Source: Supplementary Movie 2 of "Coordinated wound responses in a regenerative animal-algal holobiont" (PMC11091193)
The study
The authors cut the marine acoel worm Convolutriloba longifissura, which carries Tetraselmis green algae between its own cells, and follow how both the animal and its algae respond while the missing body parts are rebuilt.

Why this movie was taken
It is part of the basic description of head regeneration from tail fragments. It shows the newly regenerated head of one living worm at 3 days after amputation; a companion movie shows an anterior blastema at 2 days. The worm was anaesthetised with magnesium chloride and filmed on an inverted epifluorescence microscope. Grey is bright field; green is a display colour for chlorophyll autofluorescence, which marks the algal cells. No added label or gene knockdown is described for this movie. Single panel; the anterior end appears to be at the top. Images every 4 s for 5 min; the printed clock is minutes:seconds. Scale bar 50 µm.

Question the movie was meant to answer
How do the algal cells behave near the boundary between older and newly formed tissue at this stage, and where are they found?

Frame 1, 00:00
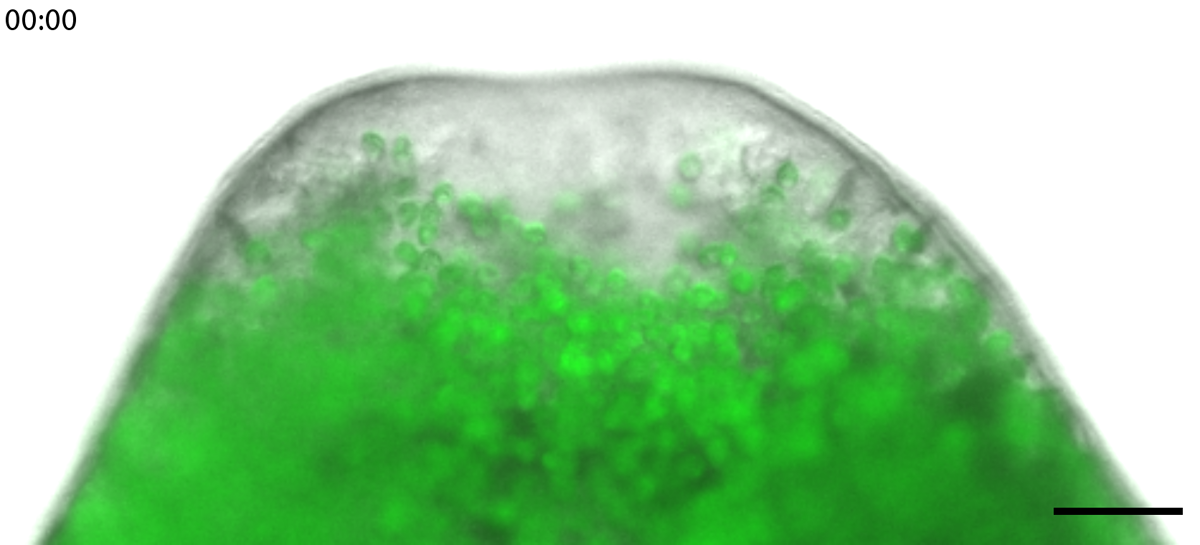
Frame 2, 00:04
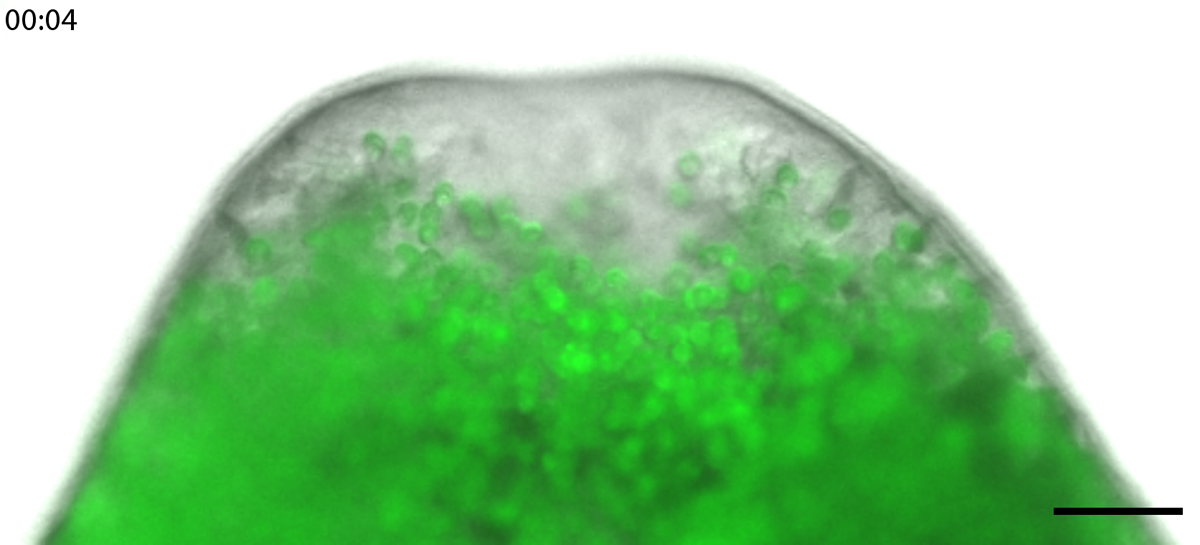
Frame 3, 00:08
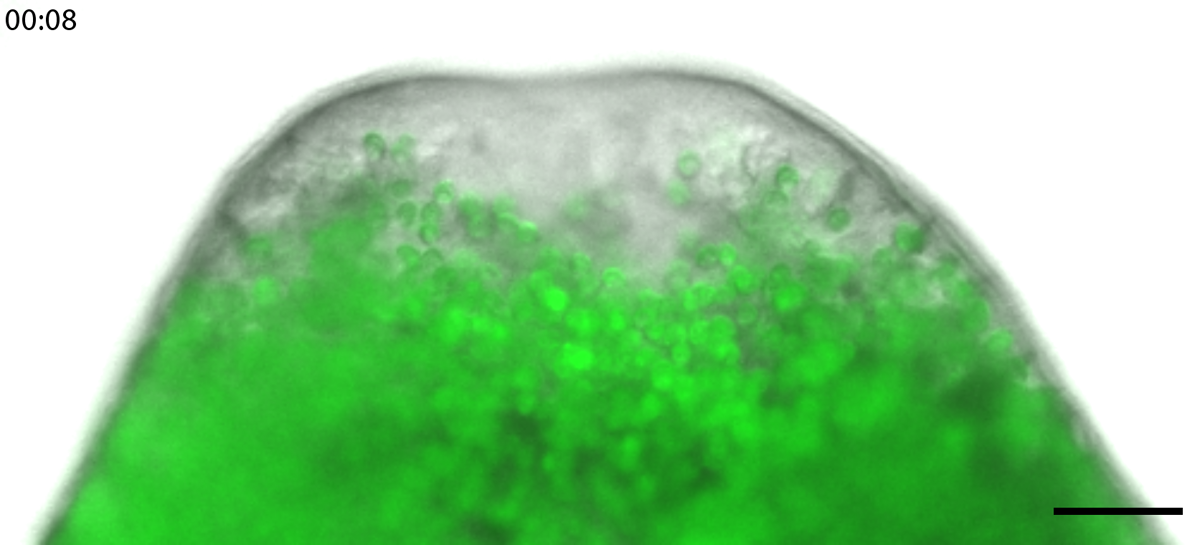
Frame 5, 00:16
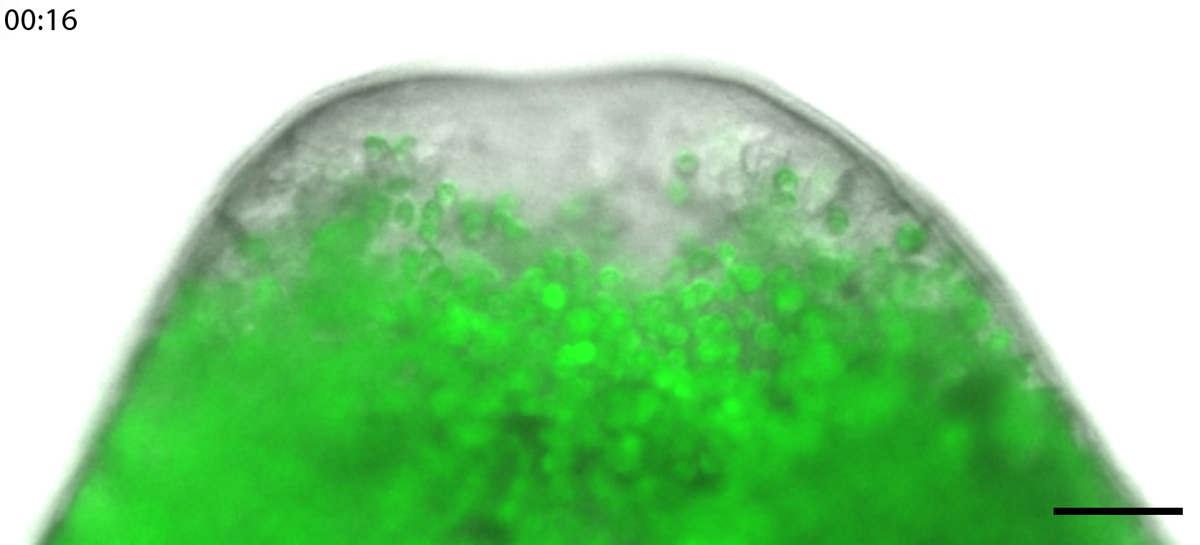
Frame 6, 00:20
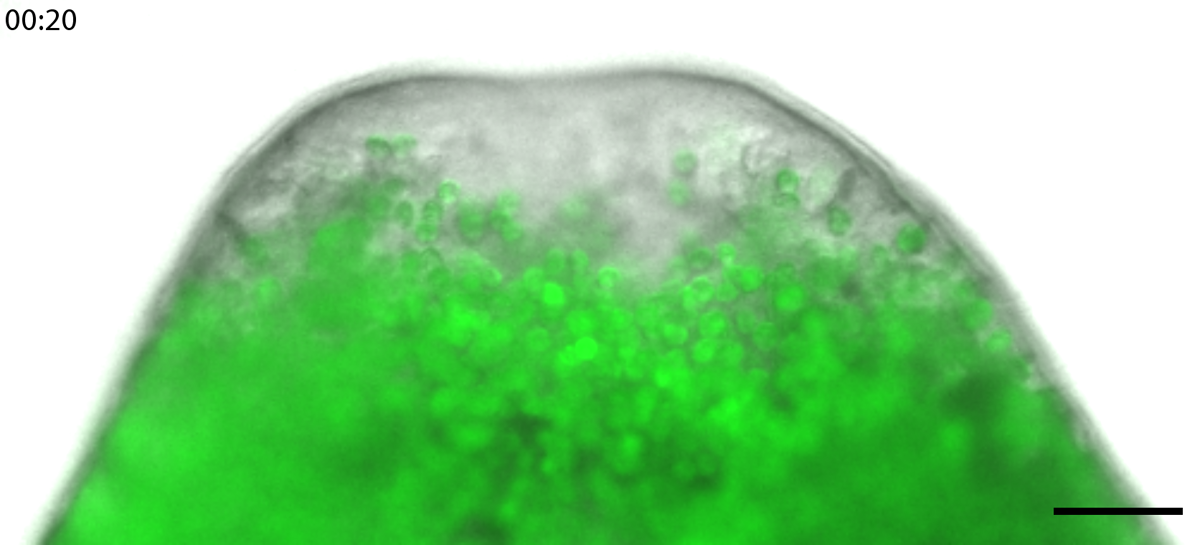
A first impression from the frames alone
Algae are mobile enough to reach the tip quickly, yet the tip stays empty, which suggests exclusion and not slow transport. Seen: one midline alga advances about 18-19 µm in 80 s (roughly 0.2 µm/s), and others shift by several µm within a minute. The foremost limit barely changes in 5 min, and about 60-70 µm of midline tissue behind the tip stays nearly free of algae. Inference: at that speed, sustained movement would cross the gap in about 5 min, while the head is 3 days old. Slow transport alone therefore does not easily explain the empty tip. Either movement is back-and-forth with almost no net gain, or something at the edge turns algae back, such as compact neural tissue, a muscle or matrix sheet, or closely packed new cells. The background asks where the algae are, not what stops them.

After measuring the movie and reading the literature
Algae wander toward a still-empty new head tip
In one worm regrowing its head, only 2 of 80 tracked algae were as fast as the first reader's example and the central gap narrowed slightly over five minutes, so the empty tip does not by itself show that algae are kept out, although a barrier could not be ruled out.

First, what could not be shown. No test here can say why the tip is empty. The one test for algae turning back at the edge would catch a simulated wall in only 25% of runs. There is one worm at this stage, filmed for five minutes.

The first reader saw a midline alga cover 18-19 µm in 80 s and reasoned that such cells could cross the empty tip in about five minutes, so something must hold them back. The alga is real: I track it over 20.5 µm, and it appears to be the cell printed in Fig. 1i. The tip is nearly dark in 4 of 4 frames sampled, and drift is at most 1 µm.

But the argument rests on an extreme cell. Only 2 of 80 tracks reach 0.2 µm/s over any 80 s; the median is 0.046 µm/s. Nor is the front still. Its shoulders hardly move, but the notch fills by up to 18.6 µm on its right side and the midline clear area shrinks about 9%; this is clear at two thresholds and mixed at two. Four tracks cross the early front line inward and none outward. That is entry, in small numbers, where exclusion predicted none.

How long should filling take? A simple spreading model with the measured range gives 0.9-8.9 h to half-fill the tip and 2.3-24.5 h to reach 90%. The authors report filling between days 3 and 4, the same order. Against this reading, motion is not purely random: 52 of 82 tracks end forward (p 0.02), and if the notch drift of 1.2 µm/min lasted, the gap would close in about 40-55 min. Yet the 14 tracks nearest the edge show no net advance, 7 forward and 7 not. Slower progress at the edge could mean crowding, a soft restriction or chance.

Neural tissue is a poor candidate: in Fig. 1h the ganglia lie deeper than this algal edge, in different, fixed animals. Day-4 heads are mostly filled, with a thin clear rim.

A puzzle remains. Algae beside the two-day blastema also move, yet its midline stays algae-poor. Late opening of the tissue, lower mobility inside it or tip growth could each explain this. The authors already report restriction at two days and free movement at three.

Verdict: observation partly confirmed; exclusion at three days not supported, though not ruled out; the core is in the source paper, and only numbers are new. Repeat snapshots of the same worms every few hours over days 2-4, with tip thickness and cell packing at the edge, would decide.

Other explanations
1. Host tissue is hard to enter early and loosens around day 3 (about 35%; may act together with wandering). For: 2-day blastema dense in nuclei with an algae-poor midline although nearby algae move; no net advance at the 3-day edge (7 of 14 forward). Against: 4 in, 0 out at 3 days, and the notch narrows. Not tested directly.
2. A fixed wall or neural tissue at 3 days (about 8%). For: not excluded, since the reversal test has 25% power and the forward variance ratio leans low (0.63). Against: entry across the line, and ganglia about 90-140 µm behind the tip by my reading of Fig. 1h, deeper than the algal edge at 44-72 µm (different fixed animals). Day-4 ganglia sit in heads that are mostly filled.
3. Tip too thin, or algae out of focus (about 5%). Out-of-focus algae would still add green, and the tip is nearly dark. Thickness not measured. A thin clear rim remains in the day-4 heads of Fig. 2a, so the very margin may hold few algae at any stage.
4. Stage drift: at most 1 µm, too small for the main changes. Contraction deeper in the tissue was not measured separately.

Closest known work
Nearest: PMC11091193 (opened), the source. Same: motile algae, clear tip, restriction at 2 days, random dispersal, and the same example alga. Left as new: only numbers (speed distribution, notch advance, time-to-fill estimate) and a slight forward bias (52 of 82) that the random-dispersal wording does not mention; one worm.
PMC4183113 (opened): the related acoel Symsagittifera roscoffensis with Tetraselmis; intact adults have 'reduced presence of algae surrounding the anterior pole'; dense blastema after decapitation; no algal motion in the passages read.
PMC4736034 (opened): head regrowth in that species; nothing on algal return in the passages found.
PMC2432043 (not opened): green hydra expel algae; different process.
Searches in checks found no measurement of algal movement into regenerating tissue.

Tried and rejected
My first draft said a strong barrier was unlikely; withdrawn, because a simulated reflecting wall is detected in only 25% of runs. My near-linear MSD as proof of random motion: withdrawn, edge exponent 0.90 has a 95% range of 0.35-1.24 and deeper tracks give 1.30 (0.70-1.66). Purely random motion: 52 of 82 forward speaks against it. Outline edge finder failed (returned its start row) and was replaced. Apparent turn-back weakened with a time-averaged front and in reversed time. Front change is threshold-dependent. Tracker recovered the Fig. 1i alga and has a low noise floor, but linking errors in the dense mass were not counted.

